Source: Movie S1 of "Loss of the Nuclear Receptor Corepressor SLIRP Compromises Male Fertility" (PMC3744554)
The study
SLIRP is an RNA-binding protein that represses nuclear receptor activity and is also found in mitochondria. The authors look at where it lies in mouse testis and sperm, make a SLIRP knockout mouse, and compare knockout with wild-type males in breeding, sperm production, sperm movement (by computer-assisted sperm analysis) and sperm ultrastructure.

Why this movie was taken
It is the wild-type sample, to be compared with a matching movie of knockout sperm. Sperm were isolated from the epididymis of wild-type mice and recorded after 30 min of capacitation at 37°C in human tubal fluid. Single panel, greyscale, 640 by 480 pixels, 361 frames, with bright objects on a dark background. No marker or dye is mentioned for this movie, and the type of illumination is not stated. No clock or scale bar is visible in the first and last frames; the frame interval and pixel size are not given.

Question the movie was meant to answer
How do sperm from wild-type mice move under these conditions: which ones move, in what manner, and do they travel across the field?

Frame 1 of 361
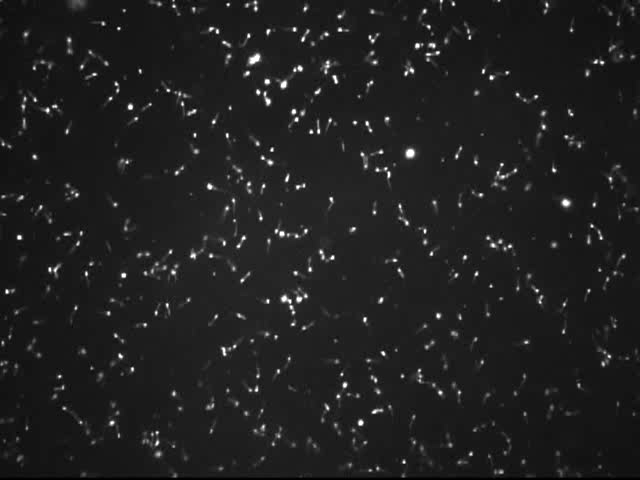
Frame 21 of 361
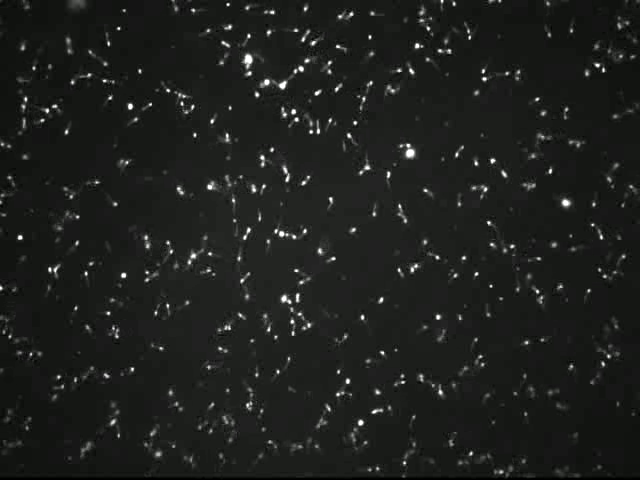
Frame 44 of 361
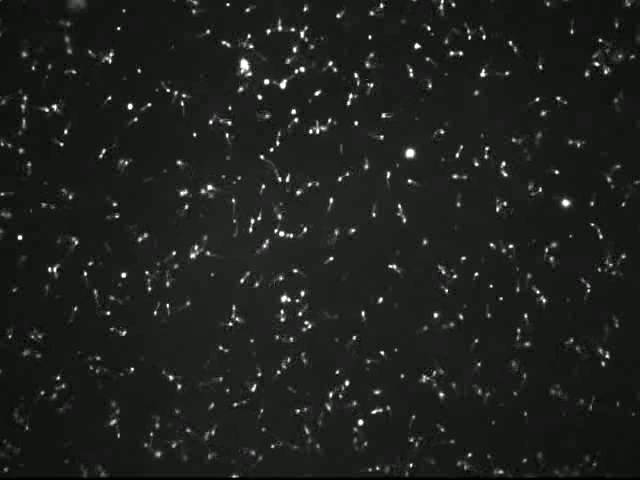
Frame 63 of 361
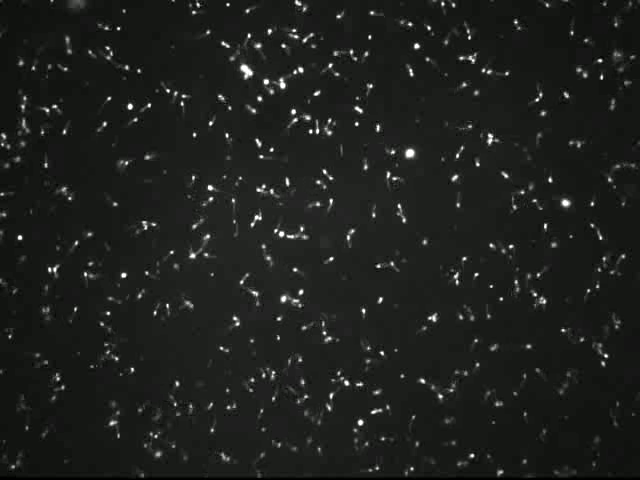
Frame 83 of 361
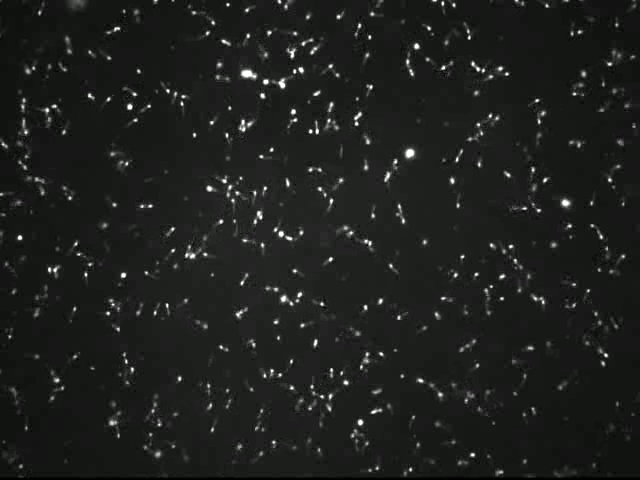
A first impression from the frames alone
The clump appears to travel a looping path that always turns the same way, with its long axis following its heading, more like one steered swimmer than a random tug-of-war. Seen in the sheets: the clump moves left and down (about frames 1-62), right (73-124), up (134-175), left again (183-237), down (242-268) and right (278-361). These legs make about one and a half counterclockwise loops as viewed, the second wider than the first. Its axis runs through much the same sequence: lengthwise around 42-52, crosswise around 93-114, lengthwise around 165, crosswise around 183-196, lengthwise around 237, crosswise around 278, lengthwise around 309-319. The axis often lies near the direction of travel, with exceptions around 203-217. The notes called this rocking, wandering and fluctuating torque, and each 20-frame step hid the order. Inference: one dominant flagellum, or several with a fixed geometric bias, drive the mass in a circle. Single mouse sperm can circle near a surface, but a slow, steady, handed orbit by a multi-lobed mass is not explained by the background.

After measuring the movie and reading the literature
One sperm clump turns steadily as it circles
In a wild-type mouse sperm sample, one bright clump (1 of the 2 travelling clumps found in two movies) made about one and a half same-direction loops while its body turned at about the same average pace, until it slowed beside stationary cells.

What cannot be tested comes first. Flagella are not resolved, there is one such clump, and the only other movie does not repeat it. The cause is therefore inference.

In the wild-type field, one bright, lobed clump loops. Tracked in all 361 frames at four thresholds, it turns about 500 degrees counterclockwise as viewed, along an 82-85 pixel path that ends 21 pixels from its start. Fifteen of 17 twenty-frame path turns have that sense. Drift is under 2 pixels and smooth; passing sperm disturb only a few frames.

Its body turns the same way in 17 of 18 windows, by about 510-600 degrees; the range reflects an ambiguous jump near frames 156-181. A sign-flip null reaches such a total with p of 0.006 or less. The best single rate is 1.9 degrees per frame, about six seconds per turn if the player's 12 s is real time. After about frame 315 spin and orbit both fade, as the clump slows beside a stationary bead.

Several tests went against the first reader or against a stronger reading. The long axis is not tightly tied to heading: alignment rarely beats a time-shifted control, and short-term turns correlate at only 0.25. A constant spin rate is not proven, since the same null gives p from 0.007 to 0.215 by block size. A persistent random walk matches the path's total turn in 0.9-7% of runs. So the loops and the shared sense are right; the steered-axis claim is not shown.

The likeliest cause is a raft of stuck cells with a lopsided push. The bright core trails in 16 of 18 windows (p of 0.002 or less), which would fit towing by a leading lobe, but towing itself is untested. A handedness shared by the sample is unlikely: free wild-type tracks split 51 to 39, and the same test detects a planted bias of 0.5 degrees per frame.

The knockout movie's one travelling clump neither spins steadily nor orbits. One clump per genotype says nothing about SLIRP.

The source passages, Figure 4 and Figures S5 and S6 do not mention the behaviour. The nearest paper opened, PMC4354980, shows single mouse sperm circling, a tethered duo spinning and a free trio swimming roughly straight. What is left as new is one free clump that orbits while its body turns with it. Group geometry and force-plus-torque models of bacteria-driven beads already make it expected: a modest new case of a known kind.

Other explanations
1. Fluctuating tug-of-war that happened to turn one way: about 15%. For: one object, about 1.4 turns; path null 0.9-7%; rate coherence not above the null for short blocks. Against: same-sense body turning p <= 0.006.
2. One non-rolling sperm with material stuck to it, circling by its own asymmetric beat: about 12%. For: such sperm circle in either sense (PMC4354980). Against: the object is brighter, wider and multi-lobed. This is a limiting case of the best explanation.
3. Handedness or flow shared by the sample: about 2%. Against: WT free tracks of 30-60 px range turn 0.27 +/- 0.22 deg/frame, 51 CCW and 39 CW of 90; a planted 0.5 deg/frame bias was seen (60 CCW, 30 CW; 0.67 +/- 0.22), so a shared bias near the clump's 1.4-1.9 deg/frame is excluded, a small one is not. KO: 43 CCW, 51 CW of 94. Linking in the crowd is imperfect.
4. Drift, passing sperm or splices: about 1%. Against: checks.

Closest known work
Nearest: PMC4354980 (passages opened). Mouse sperm: non-rolling single sperm circle CCW or CW by head orientation; tethered sperm and a tethered duo spin; a free head-attached trio swam an approximately linear path. Same: species, circling, spinning, attachment. Left as new: a free clump that orbits while its body turns the same way, 1 example.
PMC4123693 (passages opened): Peromyscus aggregates; asymmetric groups move fast and straight, star-shaped ones cancel. Same: group geometry sets motion. Differs: no orbit in the passages read.
PMC5604384 (passages opened): bacteria-driven beads trace helices under near-constant non-collinear force and torque; circles in simulation without motor torque. Same mechanism, different system.
PMC7463926 (passages opened): bovine head-to-head agglutination; no orbit in the passages returned.
PMC9338266 and PMC9640612 (chicken sperm bundles): search results only, not opened.

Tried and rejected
Axis locked to heading: failed or was threshold-dependent. Constant spin rate: not above a sign-flip null for short blocks (p 0.215 and 0.057; 0.007 for 40-frame blocks). Polar registration totals: control off by about 10-25%. Cumulative turn as a clump detector: jittering static objects score as high. Shared handedness: none seen, and a planted 0.5 deg/frame is detected. Flicker ahead versus behind: 53 vs 32 in frames 3-40, but nearly equal in 141-215 (45.6 vs 43.6). Flicker peaks near 0.05 and 0.37 cycles/frame: no beat frequency claimed, because of possible aliasing and compression. Not run: separate measurement of the sperm turning about a fixed point near the lower edge.

